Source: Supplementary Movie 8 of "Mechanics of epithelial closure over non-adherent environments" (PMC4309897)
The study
The authors grow sheets of human keratinocytes (HaCaT cell line) on micropatterned substrates, where a fibronectin-coated area surrounds a region that cells cannot adhere to, and test how the cells behave around such gaps when gap size, gap shape, cell-cell junctions or contractility are changed.

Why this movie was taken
It is part of the tests of cell-cell adhesion. The HaCaT cells stably express shRNA against desmoplakin, an adaptor protein of desmosomes; other movies show alpha-catenin knockdown and non-targeting shRNA controls. Single panel, phase contrast (grey), with the printed fibronectin pattern in red; the dark circle without red is the non-adhesive gap, 100 µm in diameter and blocked with Pluronics. Cells were seeded at high density, left to adhere for 1–2 h, and floating cells were washed off before imaging. The printed clock runs from 00:00 to 11:48 hrs over 60 frames, so about 12 min per frame. Scale bar 50 µm.

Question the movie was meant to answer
How do cells depleted of desmoplakin behave at the border of a non-adhesive gap over time, and does this differ from cells with normal desmoplakin?

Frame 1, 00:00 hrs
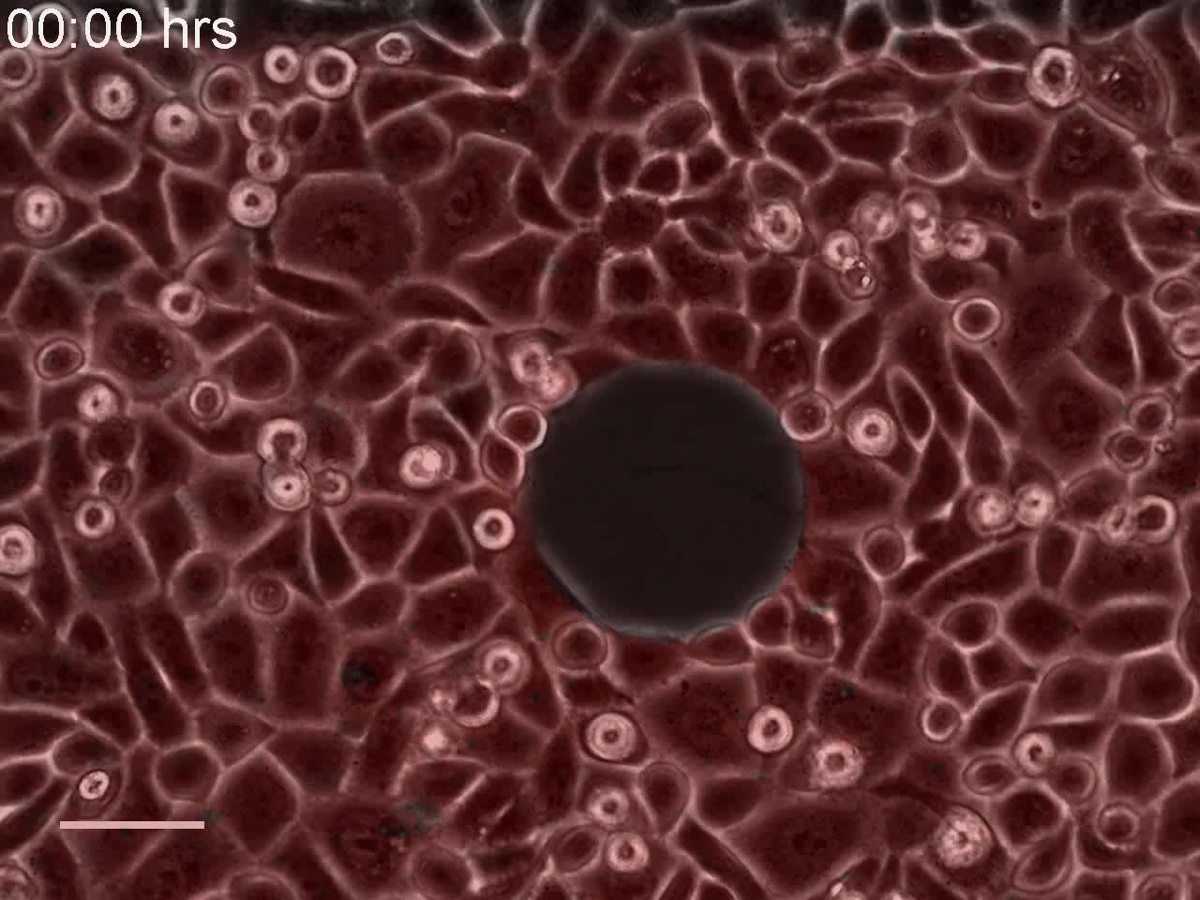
These HaCaT keratinocytes form an epithelial sheet anchored to fibronectin through integrins. Neighbours are normally coupled by two junction systems: adherens junctions, where cadherins link through alpha-catenin to contractile actomyosin, and desmosomes, where desmoplakin ties desmosomal cadherins to the keratin network. Over the Pluronics-blocked disc, cells can find no footing, so lamellipodia cannot pull them across. Any cover would have to be a suspended sheet, probably drawn in by tension in a contractile actin cable along the rim and borne by cell-cell junctions. Knocking down desmoplakin weakens the keratin-desmosome link and asks whether adherens junctions and actomyosin alone can carry that load.

At the start, the sheet is nearly confluent but still immature. Cells abut as polygons with distinct borders, so losing desmoplakin has not prevented close packing, although phase contrast cannot show which junctions have formed. Spread area varies widely, and many round, refractile cells lie on or among the flat ones; most are probably late-attaching cells 1–2 h after seeding, though some could be mitotic or dying. The gap is empty: border cells stop at the fibronectin edge and follow its curve, so matrix adhesion alone sets the margin, with no visible bridging yet.

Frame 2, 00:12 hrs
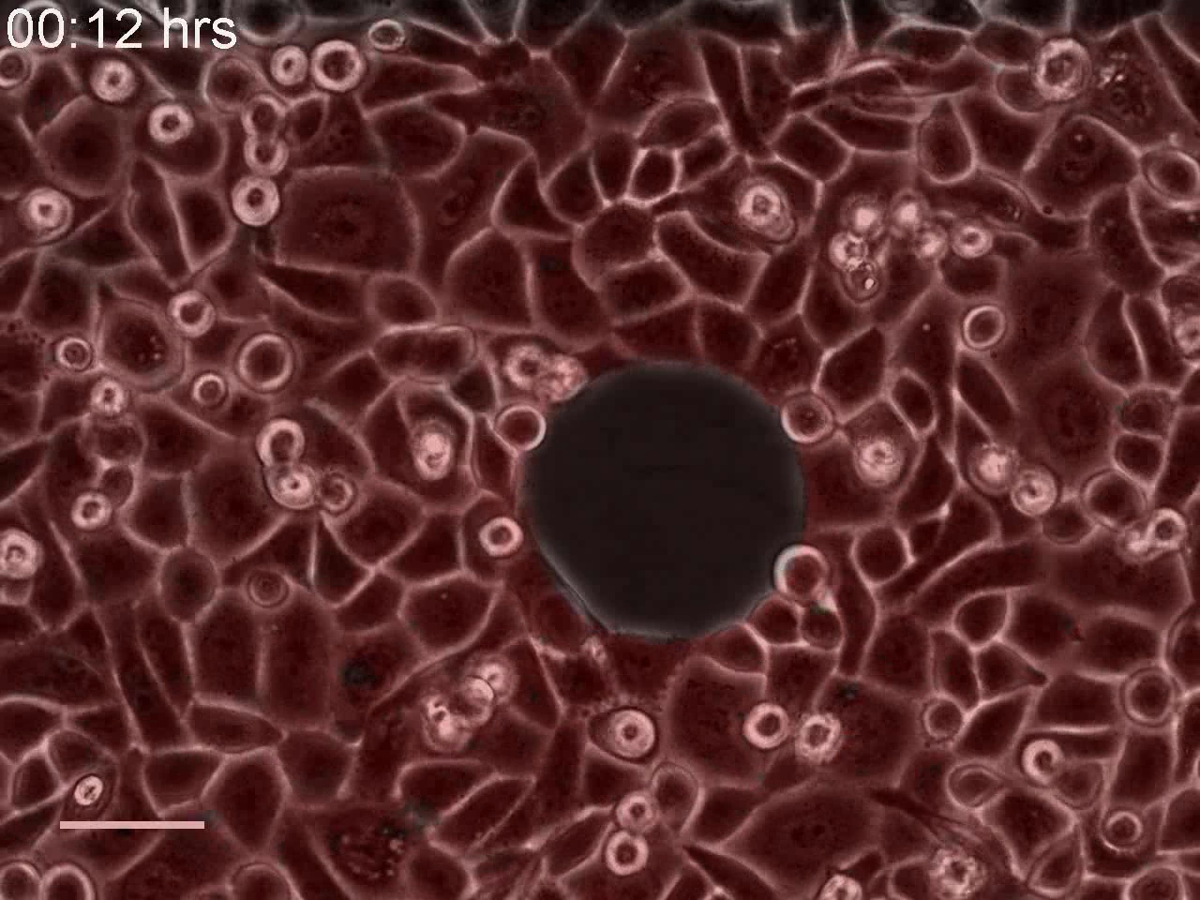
The sheet is still settling in: cells exchange round and spread shapes while integrin adhesion and cell-cell contacts are remodelled, and none has yet bridged the gap. A small round cell just behind the right rim has become angular and fitted against its neighbours, and a round cell at the lower rim is no longer distinct, probably because it has flattened. Such late spreaders would add crowding and new contacts around the gap.

Rounding also occurs. Where a thin, spread cell met the lower right rim, a round, refractile cell now sits, slightly overhanging the non-adhesive area. It may have retracted or been displaced from nearby; mitotic rounding is also possible. Away from the gap, a polygonal cell has rounded within the sheet, consistent with mitotic entry, though no division is visible.

The overhang belongs to one rounded cell, not a suspended sheet. The rest of the margin still follows the fibronectin edge, so this says little yet about losing desmoplakin.

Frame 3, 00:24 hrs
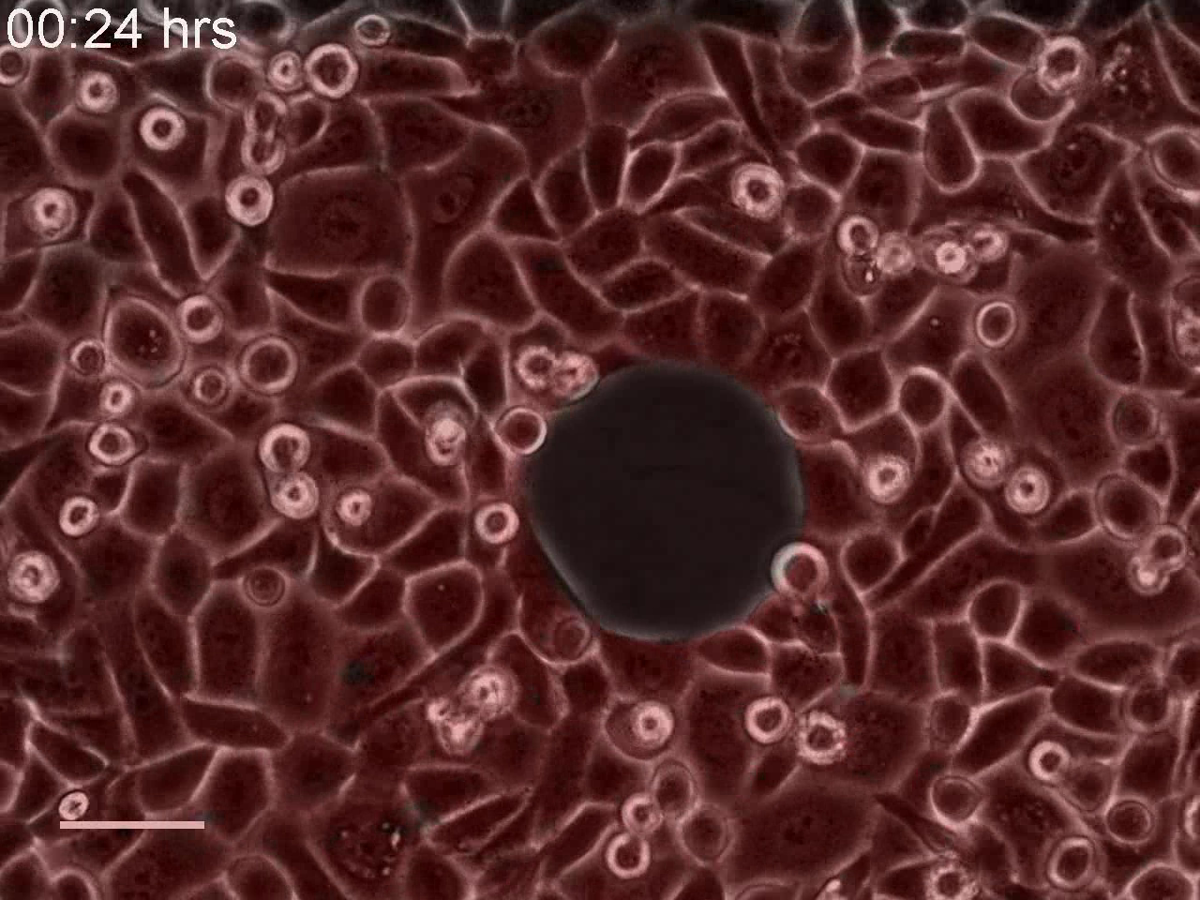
Rim cells are still settling onto fibronectin, each becoming part of the border rather than crossing it. At the upper right rim, the cell that was round and refractile has flattened, lost most of its halo and tapered away from the gap between its neighbours. It is probably gaining integrin adhesions and cell-cell contacts on the side where both are available, while its free side still follows the fibronectin edge.

The cell overhanging the lower right rim stays round and undivided, so one more interval does not separate mitotic rounding from weak attachment. At the lower left rim a faint, rounded cell outline has appeared on the fibronectin, either a settling cell or a border cell pulling in. Farther out, the loose cells on top of the sheet have shifted and regrouped, as expected if they are weakly held.

The gap remains open, with no suspended sheet, so the desmoplakin-depleted junctions have not yet faced a visible bridging load.

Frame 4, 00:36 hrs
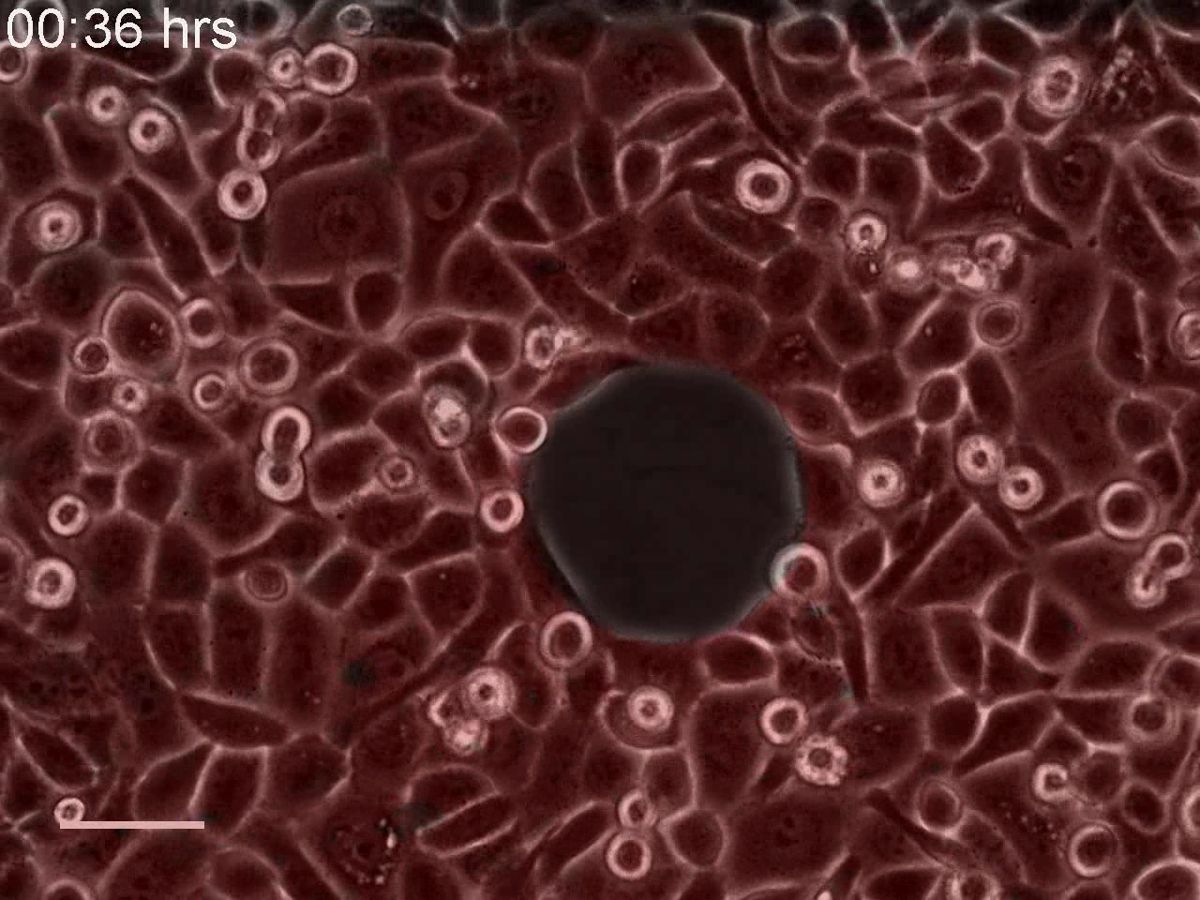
The sheet is still exchanging loosely attached cells for spread ones, and single border cells still change shape without drawing their neighbours over the gap. At the lower left rim, the faint outline noted before has become a tall, round, refractile cell. This favours rounding up over settling, either on entry to mitosis or through loss of matrix grip. The cell at the lower right rim is also still round and undivided after at least 24 min, which does not yet rule out mitosis.

At the upper left, the refractile, uneven cells resting on the rim have shifted away from the gap and only one remains distinct, exposing a smooth, flat cell margin. They were probably weakly held. The round cell just below has drawn to a point on the side facing the sheet, suggesting a new attachment there, while the flattened cell at the upper right has broadened along its neighbours.

The gap is essentially unchanged, so this interval still cannot show whether desmoplakin-depleted junctions could support a bridge.

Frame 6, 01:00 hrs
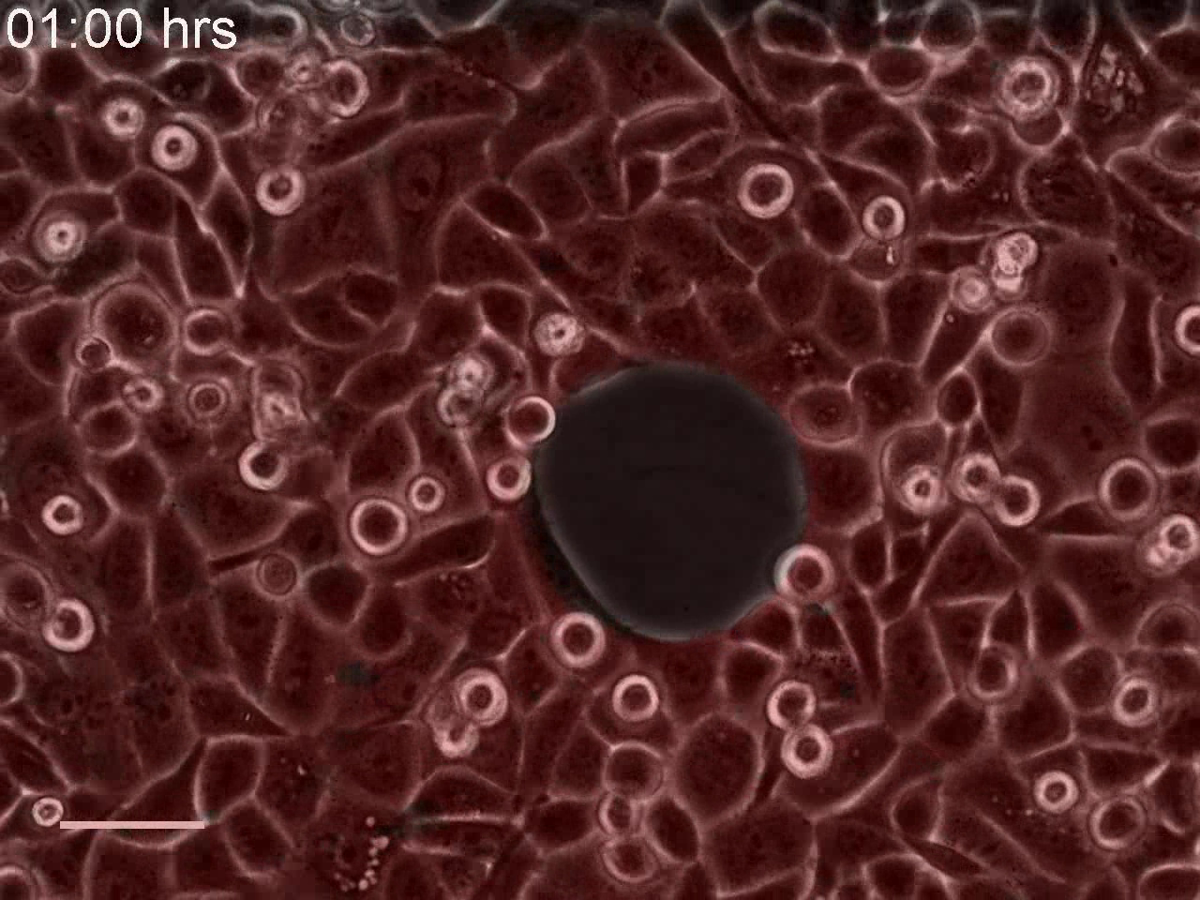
The sheet keeps exchanging spread and rounded cells, and at the lower left rim the first sign of overhang may be appearing. There the free margin now lies slightly inside the fibronectin edge, with a narrow dark crescent behind it, slightly wider than before. Cells held by their neighbours could be reaching over the blocked surface, though a phase halo could mimic so small a change. Elsewhere the margin follows the pattern closely.

Left of the gap, a flat cell rounded into a large, refractile sphere in the last 12 min. Such fast rounding inside the sheet suggests mitotic entry. Nearby, one of two paired round cells lost its halo and became uneven, probably spreading or blebbing. A small round cell on the left rim moved about 10 µm along the border without spreading, so its grip is probably weak.

The round cells at the lower right and lower left rim remain undivided; for the former, after about 48 min, mitosis is still possible but poor attachment is equally so.

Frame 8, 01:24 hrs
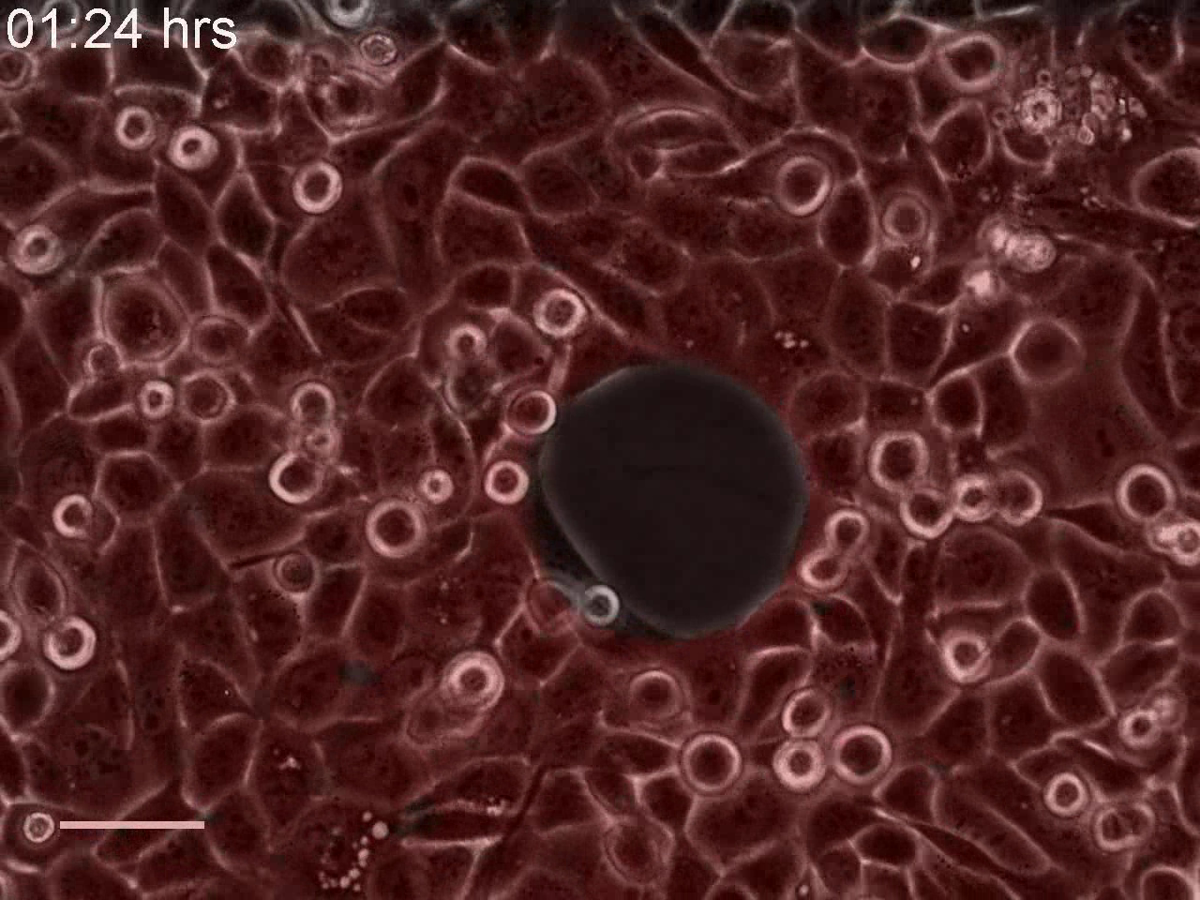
Cell division now appears at the gap's edge, and it explains the two rounded rim cells better than the weak grip I kept open as an alternative. At the lower right, the cell became elongated and blebbed, then resolved into two smaller, touching spheres beside the fibronectin edge, as expected after cytokinesis. At the lower left, the other cell lengthened toward the gap; a faint body now lies on fibronectin and a small round one over the blocked surface. These are probably daughters, one flattening where integrins can bind, the other perhaps held by cell contacts, though phase contrast cannot show what holds it.

The dark crescent there has widened by about 5 µm, to roughly 15 µm, favouring real overhang over a phase halo. The rest of the gap stays open, so desmoplakin-depleted junctions have not yet carried a broad sheet.

Away from it, flat cells to the right and below have rounded, probably entering mitosis, while a granular cell at the upper right has broken into a cluster of blebs, suggesting death.

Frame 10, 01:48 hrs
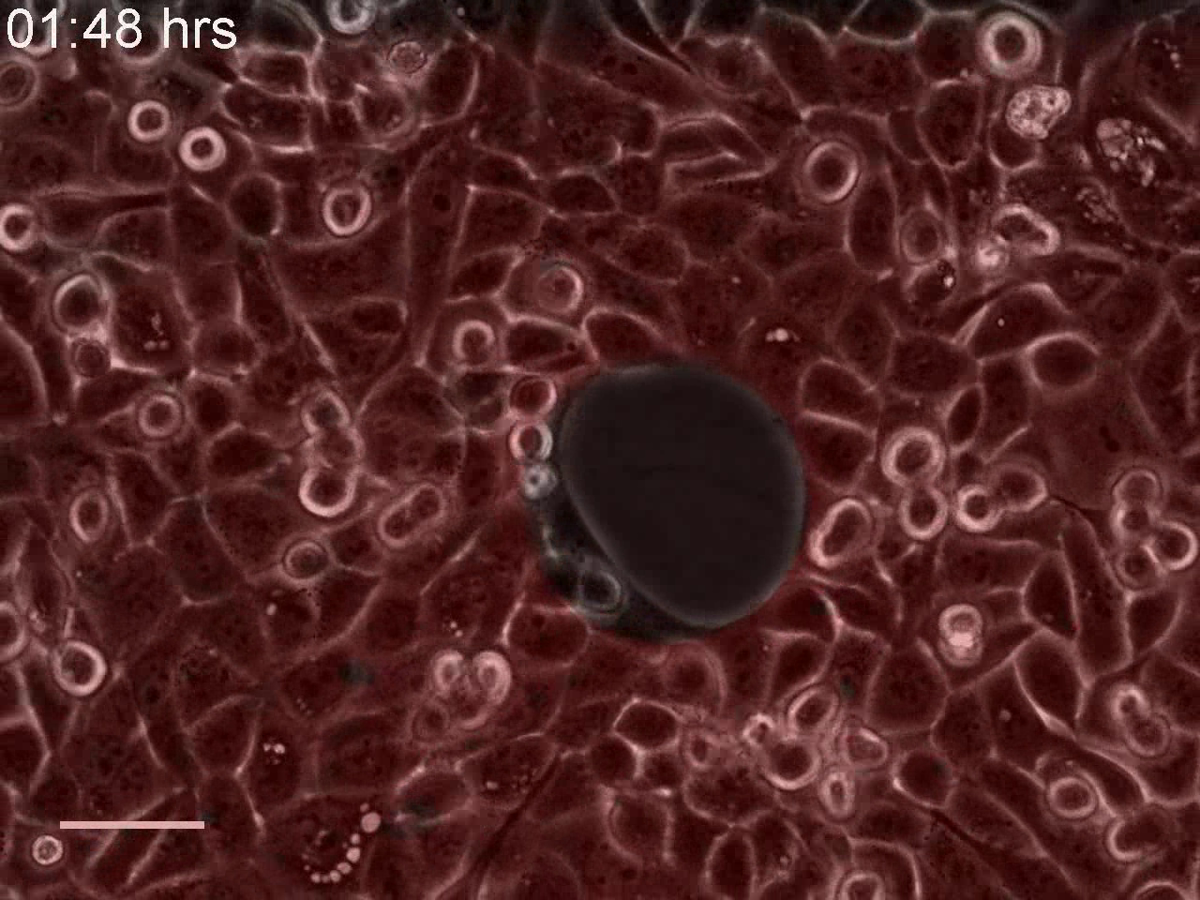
The desmoplakin-depleted sheet is now clearly reaching over the blocked surface, so the dark crescent is real overhang. Along the left and lower-left rim it has widened to just over 20 µm at its broadest, while the right margin still follows the fibronectin edge. Its smooth, unbroken free margin looks like a tensed edge, probably a contractile actin cable borne by cell-cell junctions, although actin is not visible and crowding could also push cells inward. Residual junctions therefore suffice to start bridging; whether they can sustain it is still open. The small round cell over the blocked surface has dimmed and now lies within the crescent, probably spreading into the overhang. Loose round cells have gathered farther up this rim.

Division continues behind it: the sphere left of the gap has become two-lobed, about 48 min after rounding, supporting mitosis, and another cell below has split into two. The lower-right pair now resembles one oval body, so that division is less certain than I suggested.

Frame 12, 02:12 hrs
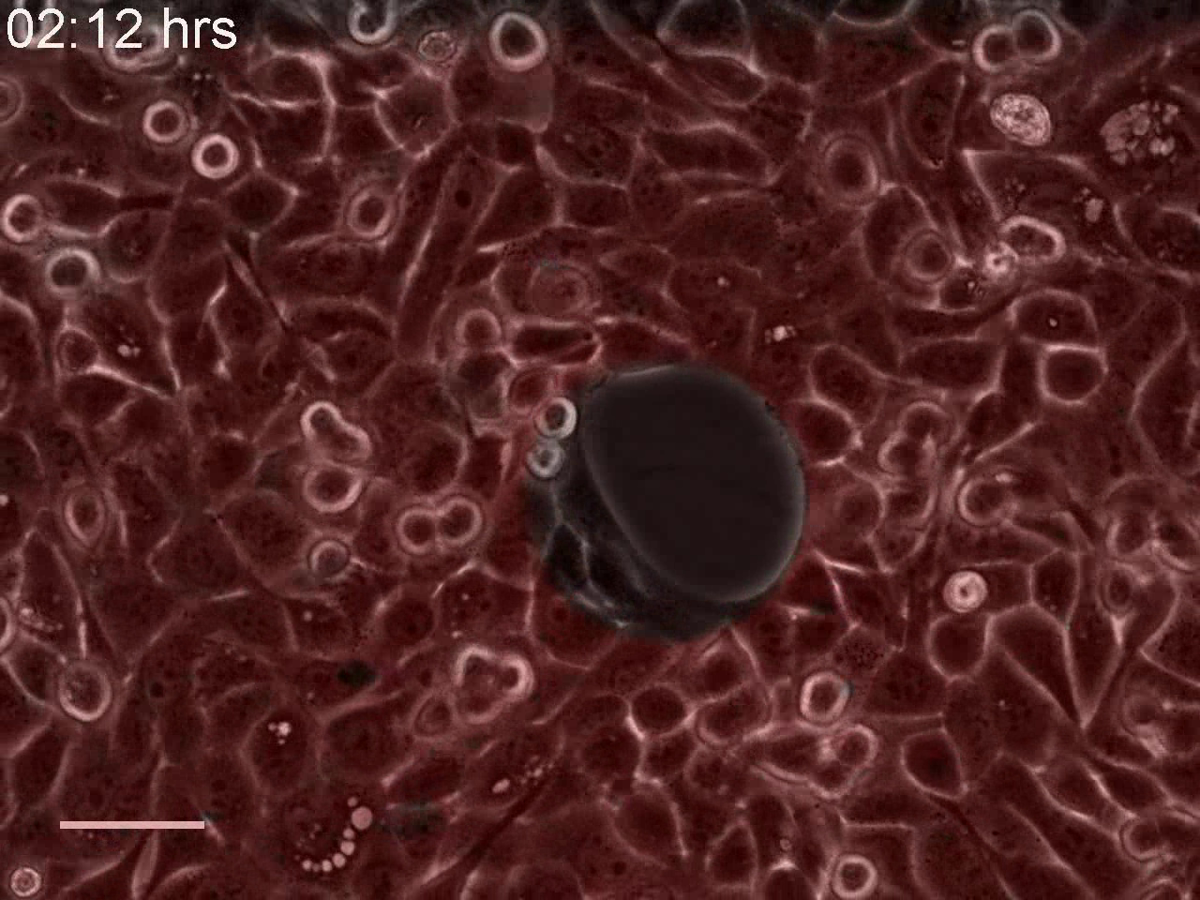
The desmoplakin-depleted sheet keeps advancing over the blocked surface, so its remaining junctions are sustaining bridging as well as starting it. At the lower left the overhang has grown to roughly 30 µm and now extends along the bottom rim, while the upper and right margins still follow the fibronectin edge. Fine cell borders cross it, so this is a multicellular sheet. The small round cell within it is no longer distinct, probably flattened into it. The smooth, nearly straight leading margin fits rim tension, perhaps an actomyosin cable, though crowding behind it could contribute. Two round cells remain on the upper part of this overhang.

Behind the border, an elongated cell left of the gap has resolved into two spheres. To the right, spheres that were already separate at 01:48 have lost most of their halos and are flattening into the sheet; whether one of them also divided cannot be told. The lower-right rim cell has also lost its halo and spread into the sheet without bridging, so its division remains unproven.

